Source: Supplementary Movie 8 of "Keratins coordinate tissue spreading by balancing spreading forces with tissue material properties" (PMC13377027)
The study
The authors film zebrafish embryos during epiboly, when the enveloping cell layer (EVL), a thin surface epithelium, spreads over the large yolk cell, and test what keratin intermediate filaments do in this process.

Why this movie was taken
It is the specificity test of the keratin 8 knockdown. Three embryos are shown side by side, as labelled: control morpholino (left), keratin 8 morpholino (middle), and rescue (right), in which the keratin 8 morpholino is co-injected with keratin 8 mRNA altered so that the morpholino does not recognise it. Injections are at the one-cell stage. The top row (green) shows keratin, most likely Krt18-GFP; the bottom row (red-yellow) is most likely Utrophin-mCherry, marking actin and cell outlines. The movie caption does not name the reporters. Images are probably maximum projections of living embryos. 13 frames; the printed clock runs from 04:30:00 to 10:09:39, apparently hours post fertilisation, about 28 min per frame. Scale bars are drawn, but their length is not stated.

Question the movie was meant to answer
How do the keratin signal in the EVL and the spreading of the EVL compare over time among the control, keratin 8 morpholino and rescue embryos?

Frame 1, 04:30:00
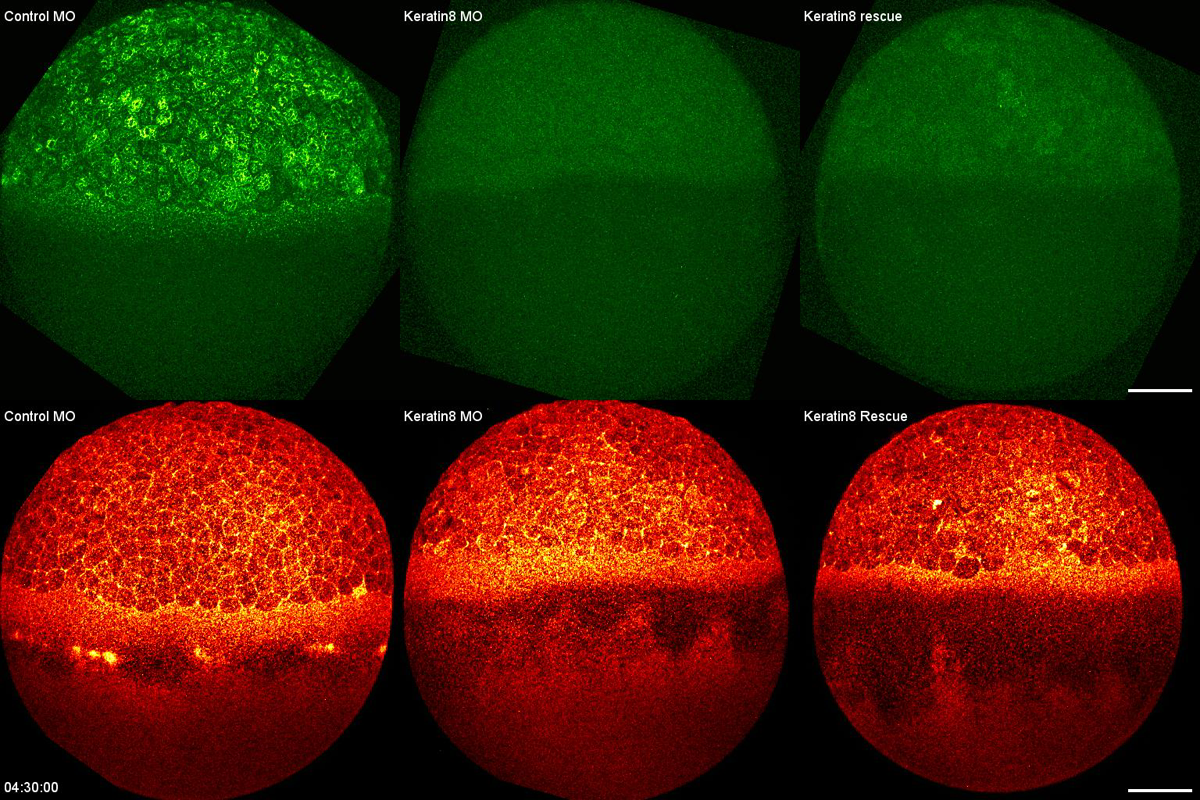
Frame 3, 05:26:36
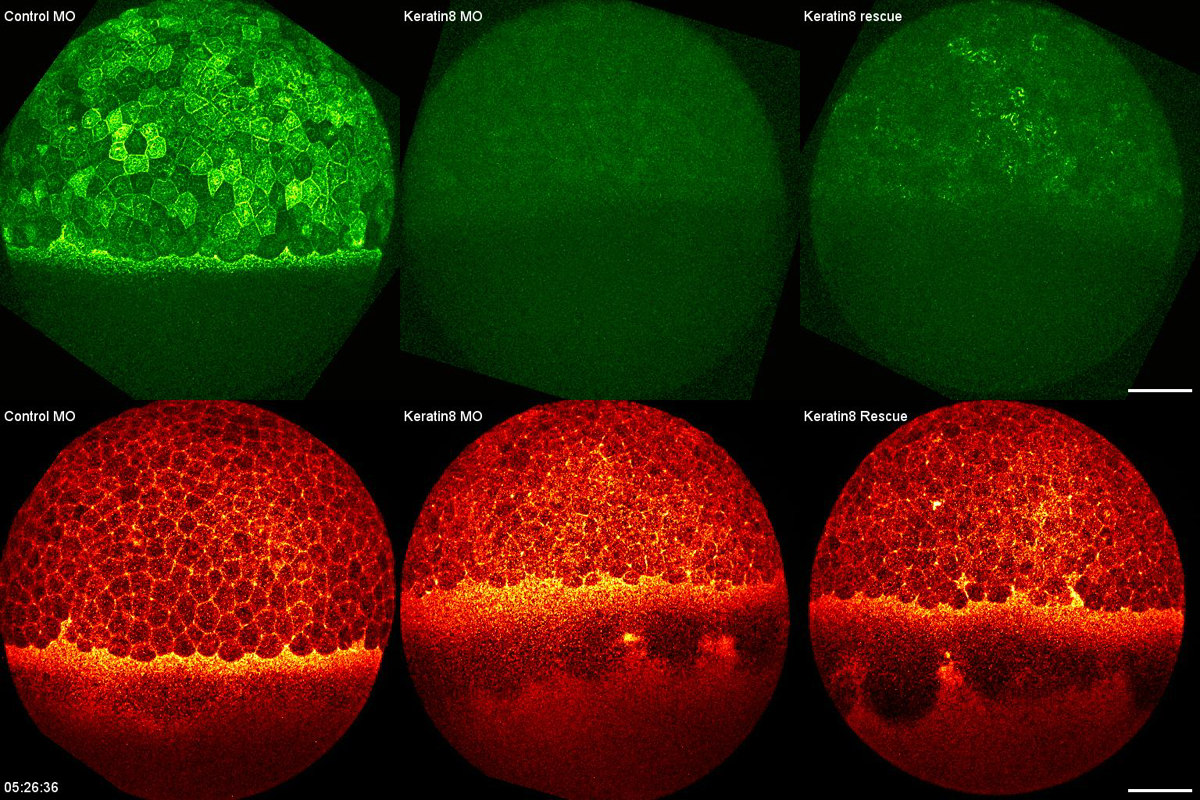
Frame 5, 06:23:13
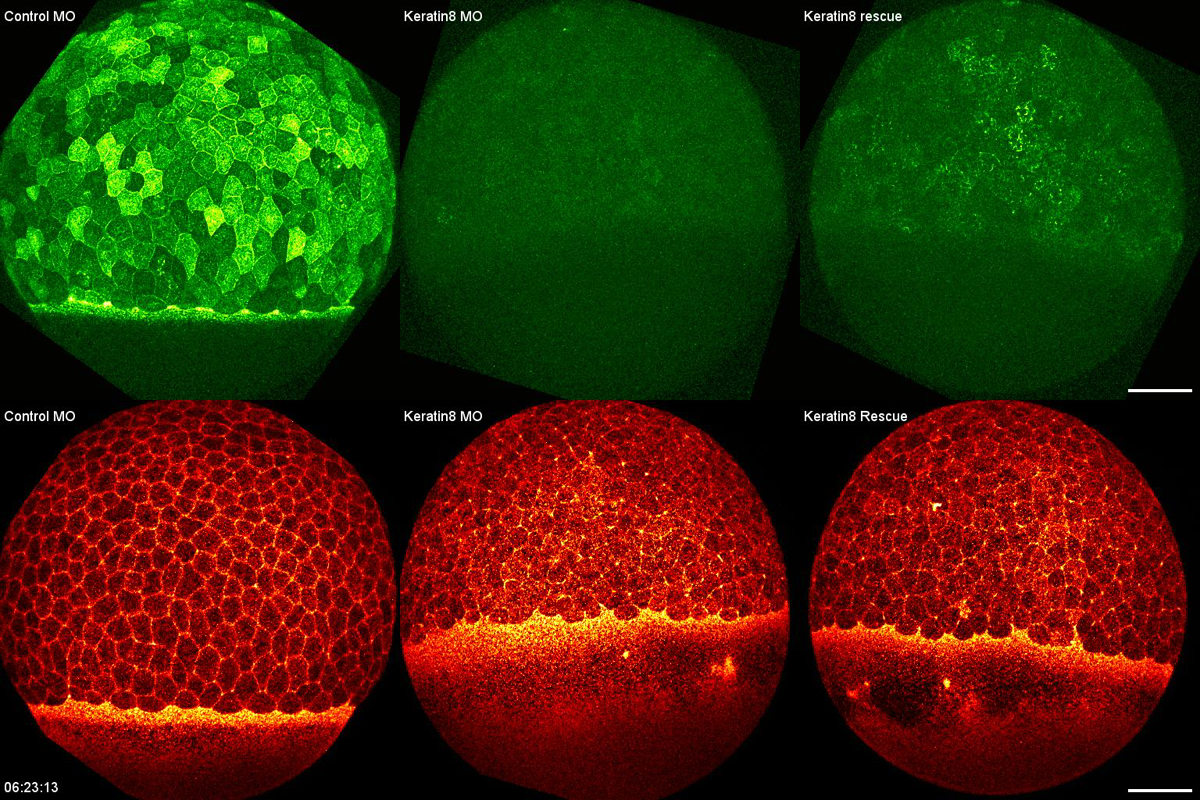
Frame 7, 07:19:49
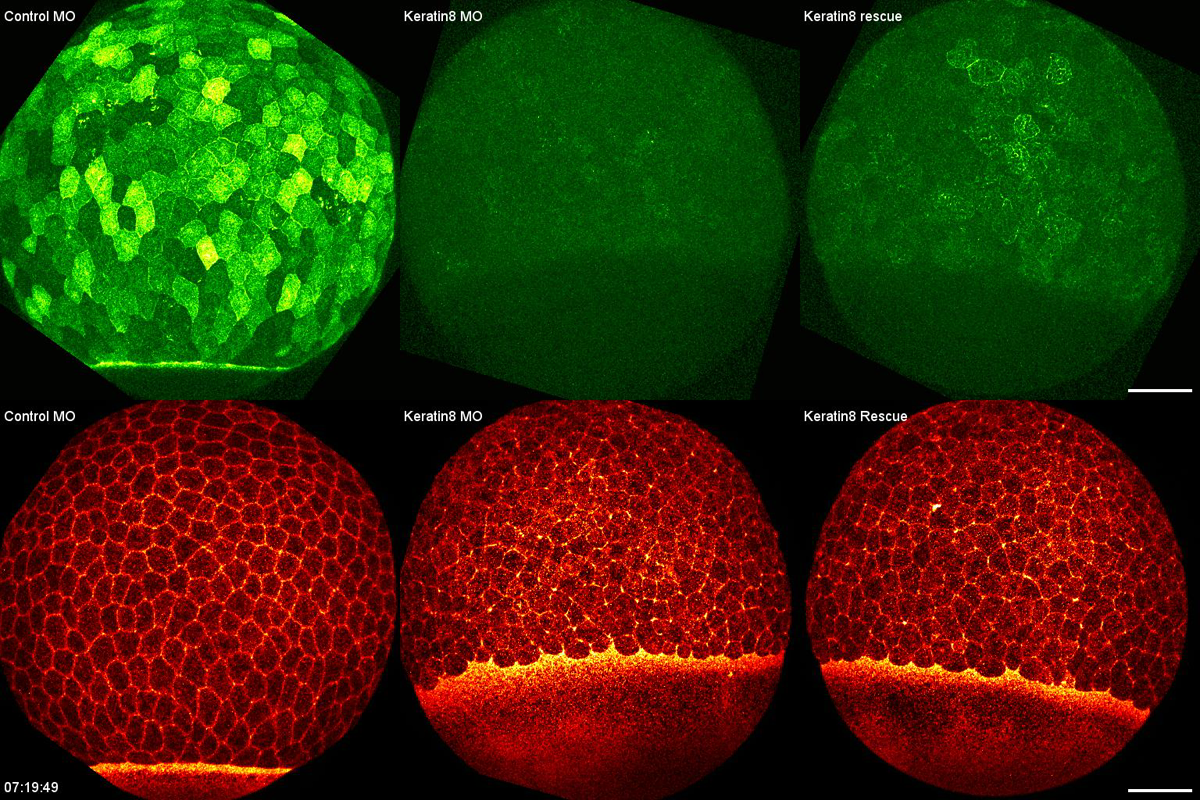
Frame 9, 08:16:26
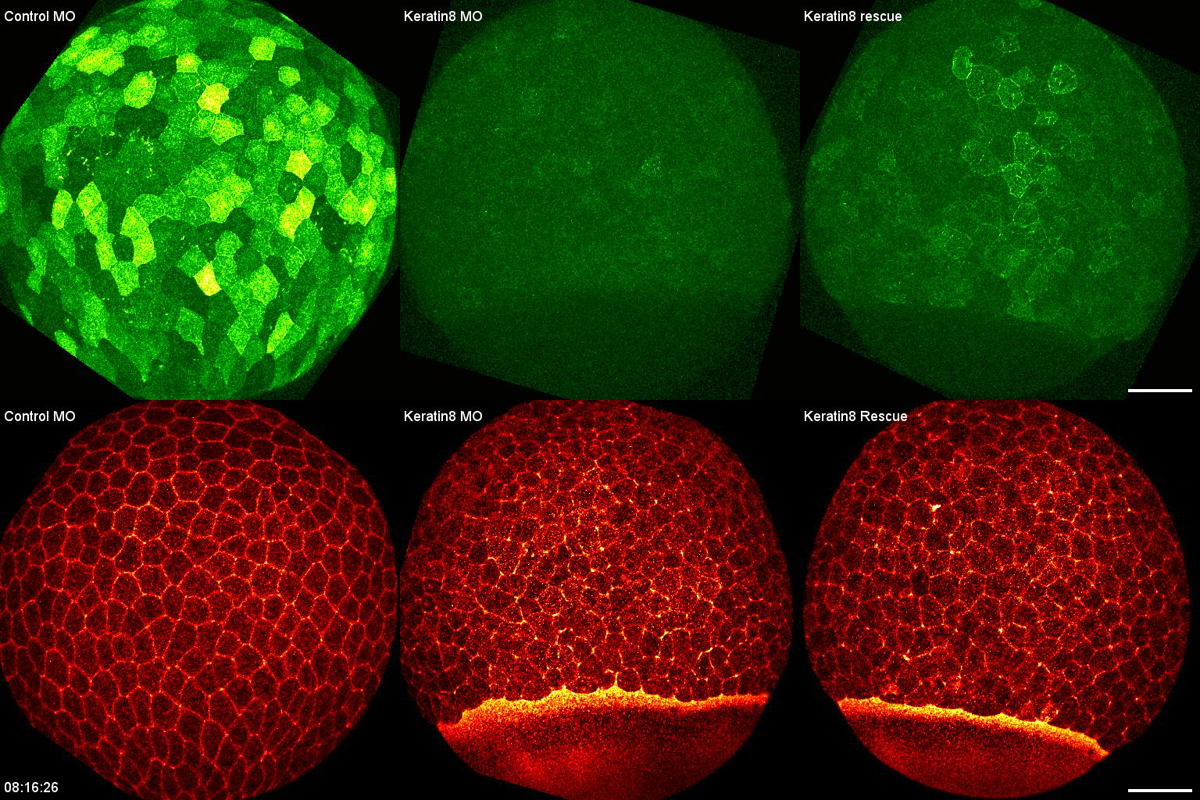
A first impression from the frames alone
Yolk-cell keratin condenses from scattered puncta into a marginal band that travels with the closing actin ring. Seen: scattered keratin puncta ahead of the control margin at 04:30 become a dense line by 05:26. The line narrows and follows the margin until it leaves view, alongside the narrowing Utrophin zone. Inference: actomyosin flow may sweep filaments into the ring, or keratin may assemble locally under load at the EVL-YSL attachment. Either would give the yolk cell its own keratin structure, separate from the EVL network. Signal from the marginal edge of EVL cells could contribute, because the projection does not separate the layers.

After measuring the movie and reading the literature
Yolk keratin gathers into a margin band
In this control zebrafish embryo, keratin specks just ahead of the spreading surface sheet gather into a narrow bright band that travels with the sheet's edge; one other control embryo clearly repeats it, two others do so weakly or not at all by brightness ratio, and the source paper already describes this yolk keratin and its compression by the actin flow.

The cause and the layer were not tested here: this movie is a projection at 28 min per frame, and no puncta could be followed. What can be checked is the pattern.

The enveloping layer (EVL) is pulled over the yolk by an actomyosin belt in the yolk syncytial layer (YSL). In the one control embryo of this movie, keratin does gather there. At 04:30 puncta form a loose zone beyond the scalloped EVL edge; an hour later they form a dense line that rides the margin. Amplitude rises from 73 to 349 over frames 1-6 and the corrected half-maximum moves in from 13 to 8 px, mostly by frame 3. The knockdown embryo stays flat (ratio 0.80-0.99) while the control climbs from 1.08 to 2.66.

Several results narrow the claim. Later narrowing is largely edge-on viewing. The Utrophin zone stays at 18-21 px after curvature correction, so keratin and actin do not narrow together; keratin occupies the margin-side part. Signal is gained, but by 3.0-fold or 1.7-fold depending on the method.

Across embryos the pattern varies. By brightness ratio it holds in 2 of 4 control embryos: this one and Movie 4, which is striking (up to 5.6). The Movie 2 control has a brighter, tighter margin but no net rise in ratio (1.80 to 1.83). The Movie 1 control has only a weak puncta zone (0.84-1.22). Both keratin-morphant embryos lack a band.

The paper supplies what the movie cannot. YSL-only keratin 4/8 knockdown removes the puncta zone while EVL filaments remain (Fig. 7A), and a cross-section places filaments in the YSL (Supp. Fig. 5A). The authors report keratin flow near the boundary and say actomyosin flow compresses the keratin network (Supp. Fig. 5B-C). Fig. 2A draws the belt narrowing. So the reader's sweeping idea has support in the paper's flow data, and local assembly remains open.

One result speaks against strict dependence on myosin: in 1 of 1 CAMypt embryo a narrow band still forms, dimmer and later (0.99 to 2.29). Partial inhibition could explain it; flow was not measured.

Verdict: real in this embryo, variable among controls, and already described, drawn and interpreted in the source paper, the nearest known work. What is left is a time course of band width and brightness. The matching behaviour of actomyosin is established; searches found no other paper on the band. Low interest as a new finding.

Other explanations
1. Band mainly within marginal EVL cells: about 0.07. Against: puncta beyond the edge, the paper's YSL-specific knockdown and cross-sections. For a minor share: Fig. 7A (bottom) shows a thin EVL-edge cable without YSL keratin, and the keratin peak moves to +1 px in frame 6, at the EVL edge.
2. Foreshortening or projection: accounts for much of the narrowing after frame 3. Against as sole cause: width and amplitude change most in frames 1-3 with cos at least 0.96, and the krt8 MO shows no band at any margin position.
3. Local assembly or rising expression at the loaded boundary, with little transport: about 0.35 as the main cause. For: signal gain; CAMypt band. Against: the paper's PIV shows keratin flow near the boundary.
4. Display scaling or saturation: unlikely; the MO panel in the same movie stays flat and Movie 4 shows the band with a dim EVL. It does limit the amplitude figures.

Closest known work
Nearest, opened: PMC13377027 (the source paper). Same structure, place, transgene and proposed mechanism. Left as new: only a time course of band width and brightness in one embryo, and its variation among control embryos.
PMC12912265 (Camsap2a; passages opened): actin and myosin flow from the vegetal pole and assemble into the e-YSL band; same behaviour for actomyosin; the passages returned do not treat keratin.
PMC7067805 (abstract only): inward keratin flow in migrating human keratinocytes.
PMC7924876 (abstract only): keratin network reorganisation in HaCaT cells when actin or tubulin polymerisation is inhibited.
Five searches returned no other paper on this band. Earlier work on YSL keratin cited by the source (its refs 50, 51) was not opened.

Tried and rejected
Unaligned column profiles: wrong peaks in frames 1 and 8; replaced by margin-aligned profiles.
RGB integral in frames 7-8: background window ran off the embryo (negative in frame 8); not used.
Threefold signal gain as a firm figure: the second method gives 1.7-fold; narrowed.
Half-widths from the green-only edge finder: not monotonic in Movie 4 (4, 4, 5, 5, 10, 6, 5, 5, 9, 8, 5, 5 px) because the edge it locks to differs; Movie 4 narrowing therefore rests on the images and ratio, not on this width.
Narrowing of the Utrophin zone: mostly foreshortening in frames 1-6.
Movie 3: EVL fields, not testable. Puncta tracking: 28 min per frame is too slow.

